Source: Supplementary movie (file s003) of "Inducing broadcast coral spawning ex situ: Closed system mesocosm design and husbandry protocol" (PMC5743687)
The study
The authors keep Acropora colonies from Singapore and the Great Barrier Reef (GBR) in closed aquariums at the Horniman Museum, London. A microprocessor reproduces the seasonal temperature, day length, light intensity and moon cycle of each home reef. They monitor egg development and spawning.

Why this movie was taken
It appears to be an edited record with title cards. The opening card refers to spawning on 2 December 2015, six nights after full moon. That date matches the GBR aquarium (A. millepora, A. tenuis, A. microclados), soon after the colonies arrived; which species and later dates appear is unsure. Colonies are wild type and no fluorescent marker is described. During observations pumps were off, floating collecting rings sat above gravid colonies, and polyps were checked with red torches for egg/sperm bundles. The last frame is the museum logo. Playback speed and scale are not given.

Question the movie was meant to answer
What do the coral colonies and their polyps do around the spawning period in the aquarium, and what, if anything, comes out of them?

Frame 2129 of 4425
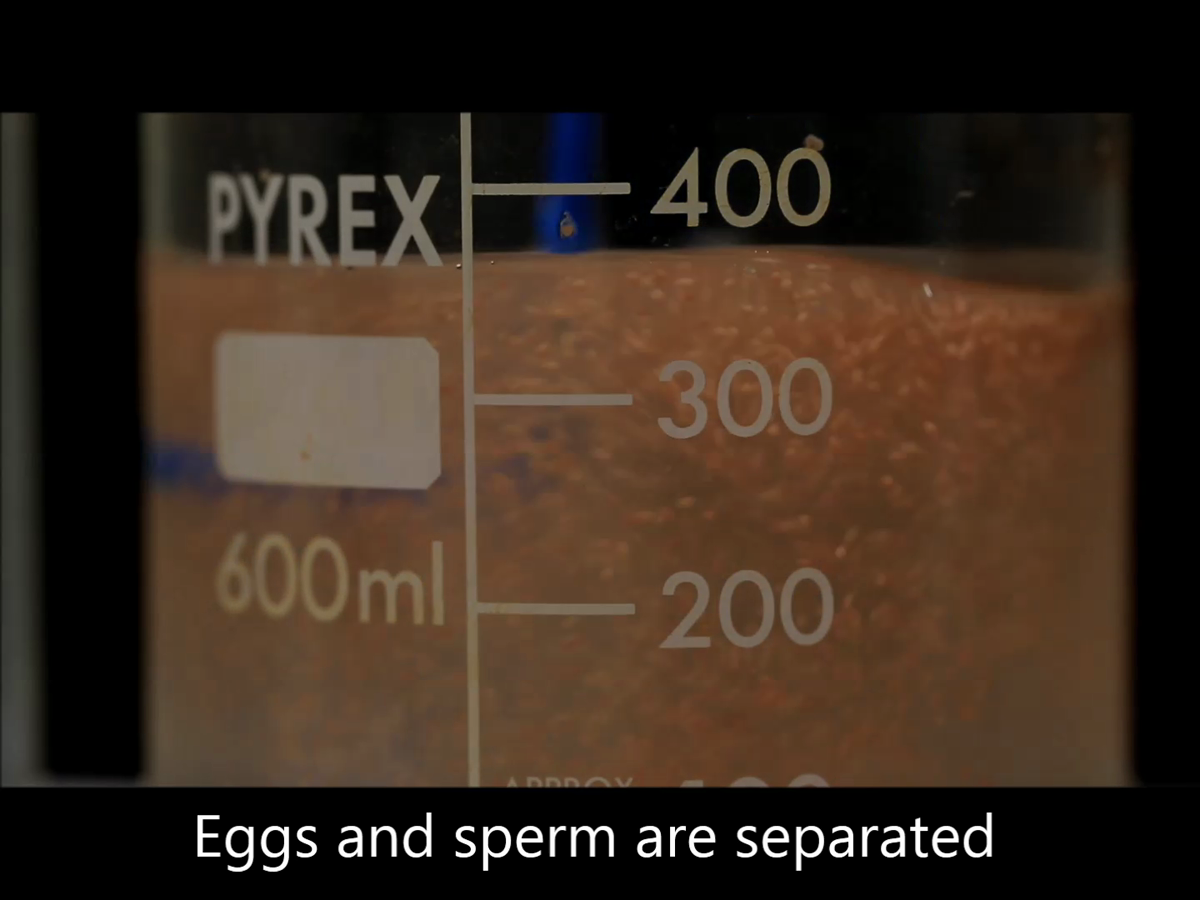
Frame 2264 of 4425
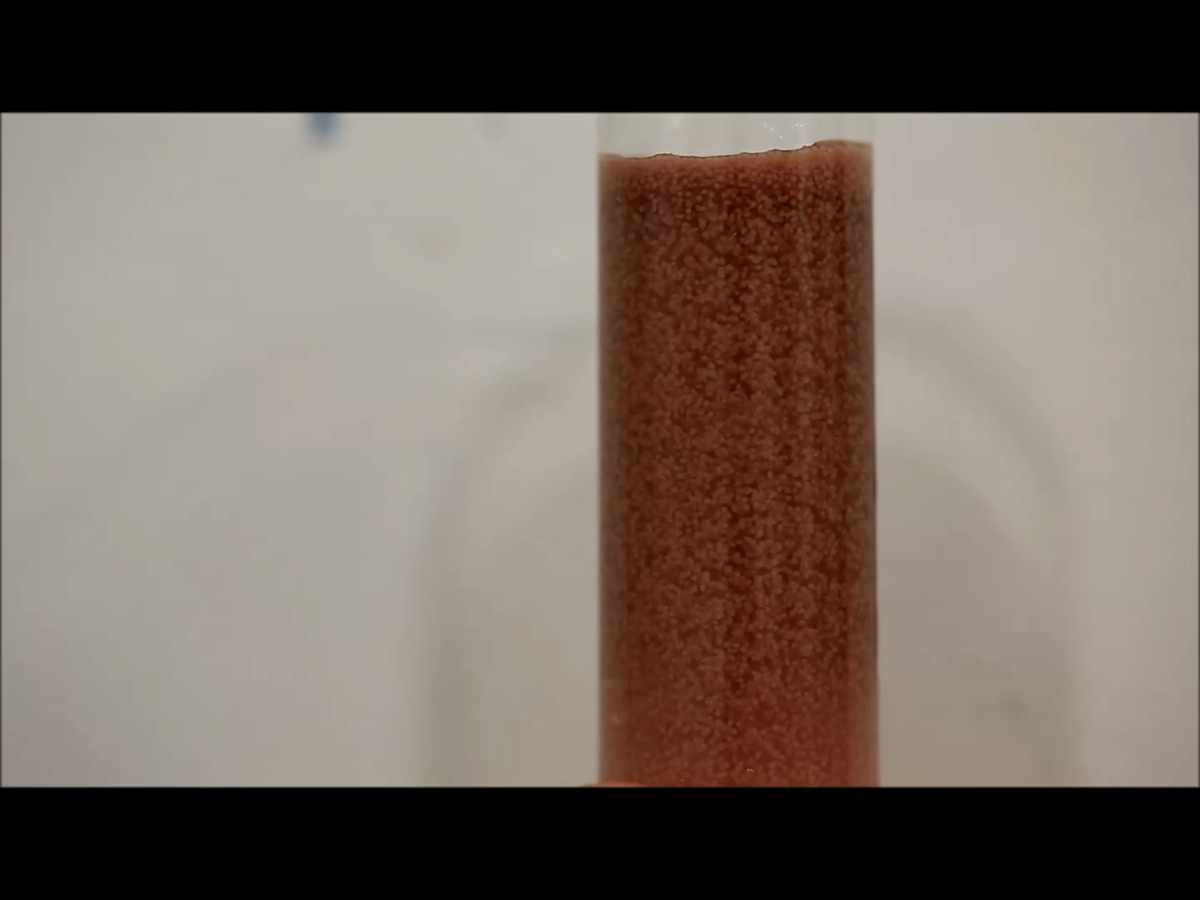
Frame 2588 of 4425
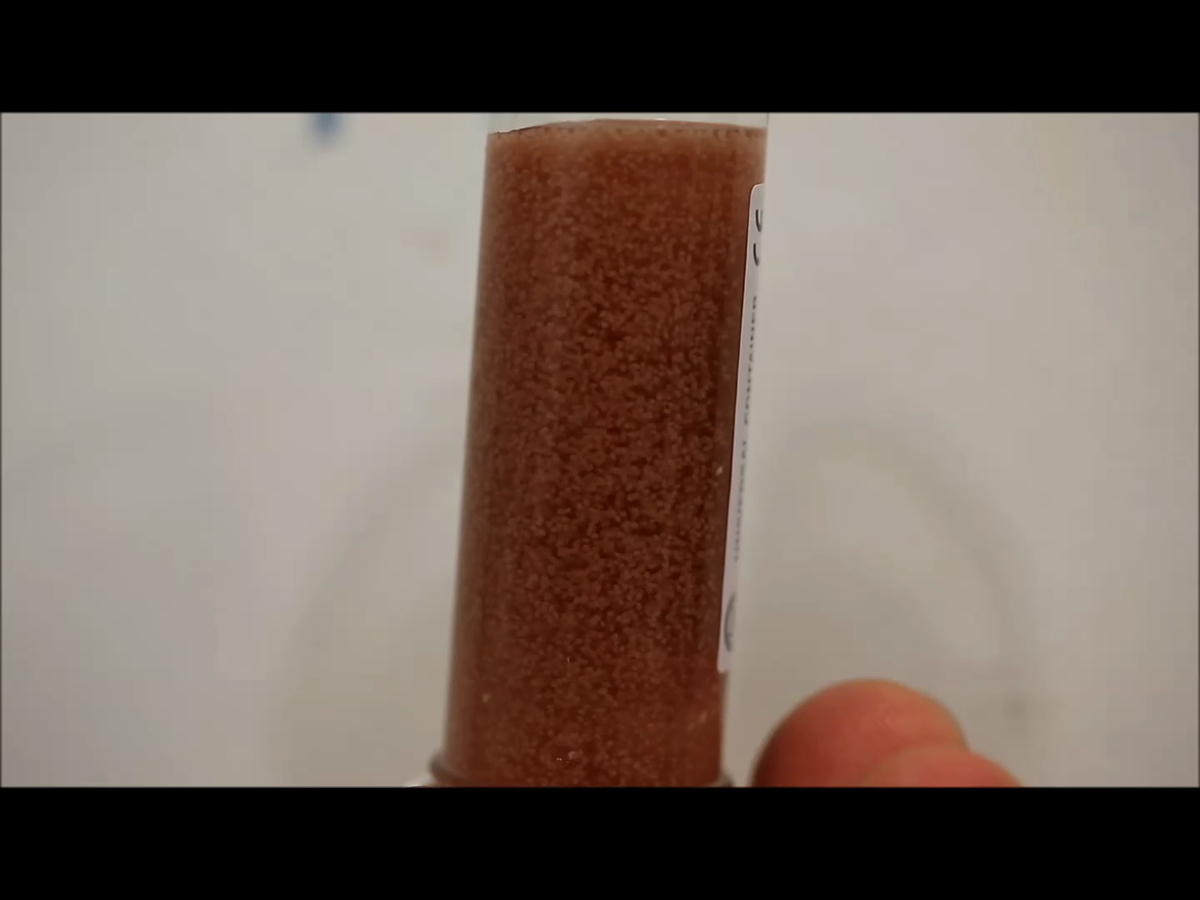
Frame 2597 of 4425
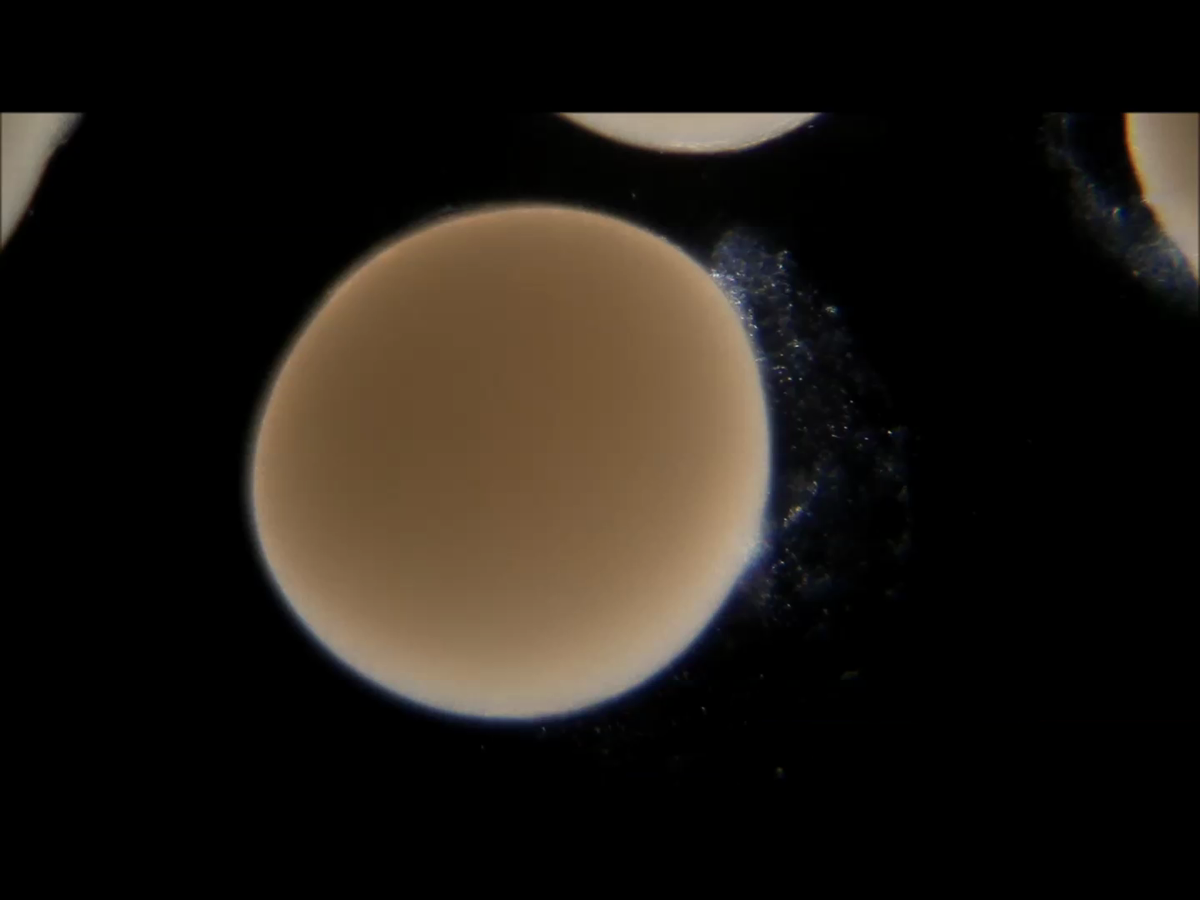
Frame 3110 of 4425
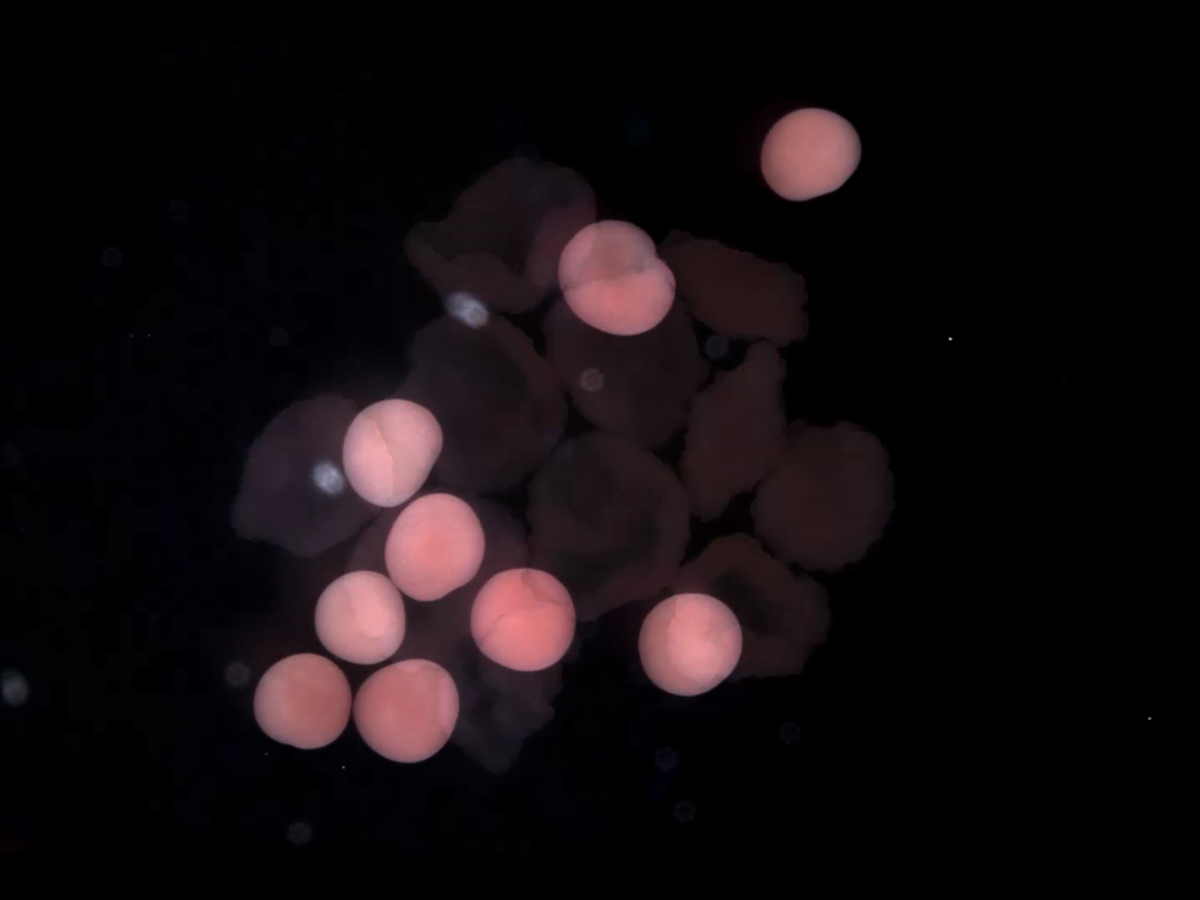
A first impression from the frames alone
The probable sperm cloud covers only one side of each egg. The cloud stays against one side of the central egg over about 40 frames, coincides with slight flattening, and a second egg carries a similar patch on the side roughly facing it. Random mixing should coat eggs more evenly. A localized attractant near the animal pole, a stronger combined attractant between eggs, a leftover contact site or patch of bundle mucus, or sperm added from one side could explain it. A sperm-receptive region would be the most interesting reading.

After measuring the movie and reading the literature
Sperm cloud sits on one side of egg
In a museum film of coral fertilisation, a glittering cloud of probable sperm stays on one side of the only egg seen whole and leaves the opposite side bare; sea anemone and jellyfish eggs are already known to receive sperm at one pole, and leftover spawning mucus could look the same.

What cannot be tested comes first. The film shows no nucleus, polar body or first furrow on these eggs, no time before sperm were mixed in, no rinsed egg and no delivery direction. The cause of the pattern is therefore open.

What is seen: a speckled cloud lies against the right side of the central coral egg, the only one of four shown whole. In 11 of 11 decoded frames, 82-83% of the surrounding light falls within a 75-degree arc and the opposite side is black. These frames are one continuous view, so this is one egg, not eleven events. A neighbouring egg also carries a patch; the other two are cropped and show none on the arc in view. The statement that the cloud covers one side of 'each egg' is thus only supported for 1 of 1 whole egg, and 2 of 4 overall.

The cloud's fine texture partly persists and partly changes (0.63 between decoded frames, against 0.90 at the egg rim), as expected of moving bodies held in place, though compression contributes. Both later close-ups show sperm-like cells unevenly along an egg's edge. The first is clear: texture 9-16 over most of the crest, falling to about 3 at both ends. The second is weaker: 6.5-8.8 over 16 degrees against 2.7-3.9, but a blurred fringe extends further, so focus may exaggerate it. These eggs may be the same ones, and were chosen for display.

Several measurements go against a receptive region. Flattening does not predict sperm, since the egg has another flat, bare sector. The cloud has lobes like a matrix, and the neighbour's patch is partly a sheet standing away from its egg. White material between eggs and in flocs appears in the film's own bundle shot. Leftover bundle mucus or sperm mass is therefore nearly as likely (40%) as sperm collecting at a preferred region, perhaps the animal pole (45%). One-sided delivery or trapping takes about 12%.

The source paper does not discuss it; Figures 5 and 6 and both supplements contain nothing on sperm around eggs. The idea is familiar in the phylum. The nearest opened paper, on Nematostella, cites numerous sperm at the pronucleus site with single sperm elsewhere, and hydrozoan eggs fertilised only at the polar-body site. Lophelia eggs among many spawning males were instead covered all over. What is left as new is one Acropora egg with a one-sided cap, pole unknown. Rinsed eggs, uniformly mixed sperm and a later first furrow would decide it.

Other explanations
1. Leftover bundle mucus or sperm mass on a former contact facet, about 40%. For: flat facet with corners at the cloud's ends, matrix look, detached sheet on the neighbour, persistent texture; the bundle shot (2177) shows white material between eggs and as loose flocs. Against: sperm-like cells are dense and moving at the edge in close-up 1, though sperm can sit in mucus; a second flat sector is bare.
2. Sperm added from one side, flow, trapping, or a stronger combined attractant between two eggs, about 12%. For: the two patches face each other; faint specks lie mostly right and below. Against: the narrower gap between central and top egg holds only faint haze; the field beyond the cloud is nearly empty (0.02 grey levels).
3. Uneven lighting, clipped blacks, focus or compression, about 3% as the whole cause. For: the egg is brighter at lower right, the left background is exactly 0, and focus affects close-up 2. Against: the cap ends abruptly at 45-50 degrees, the bright lower rim has little around it, the neighbour's patch lies on a different side, and bright-field close-up 1 repeats the unevenness.

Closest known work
Nearest opened: PMC5552035, Nematostella histology. Same: it cites earlier work with numerous sperm at the pronucleus site of naive eggs and single sperm elsewhere; also lists Freeman & Miller 1982 ('Hydrozoan eggs can only be fertilized at the site of polar body formation'), Noda & Kanai 1981 and Carre & Sardet 1981 (not opened). Differs: sea anemone and hydrozoans, pole identified. Left as new: only the sight of a one-sided cap on one whole Acropora egg, without the pole identified.
PMC10394420 (opened): cites Morita 2006 (Acropora eggs regulate sperm motility, chemotaxis and inhibition) and Coll 1994 (Montipora egg attractants), neither opened; no site on the egg in the passages read.
PMC8943061 (opened), Acropora tenuis: chemoattractants may help, but no practical observations of gamete interactions.
PMC4100773 (opened), Lophelia: some eggs completely covered in sperm when many males spawned; opposite pattern.
PMC10157049, PMC5663941, PMC8967929, PMC4950549 (opened): no returned passage on where sperm sit on coral eggs.

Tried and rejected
- Lighting or black-clipping as whole cause: rejected on the lower rim, neighbour and close-ups.
- Free-swimming sperm alone: rejected, texture persists.
- Entirely static debris: moderate evidence against; compression also lowers correlation of faint texture.
- Flattening as predictor of sperm: rejected, another flat sector is bare.
- First close-up masks followed brightness and missed the edge by tens of pixels; the circle fit for 2721 was poor (residual 8 px). Both were replaced by a hand-placed edge and, for the second close-up, the good circle fit (3 px); unevenness remained.
- Animal-pole test: impossible in these pixels.

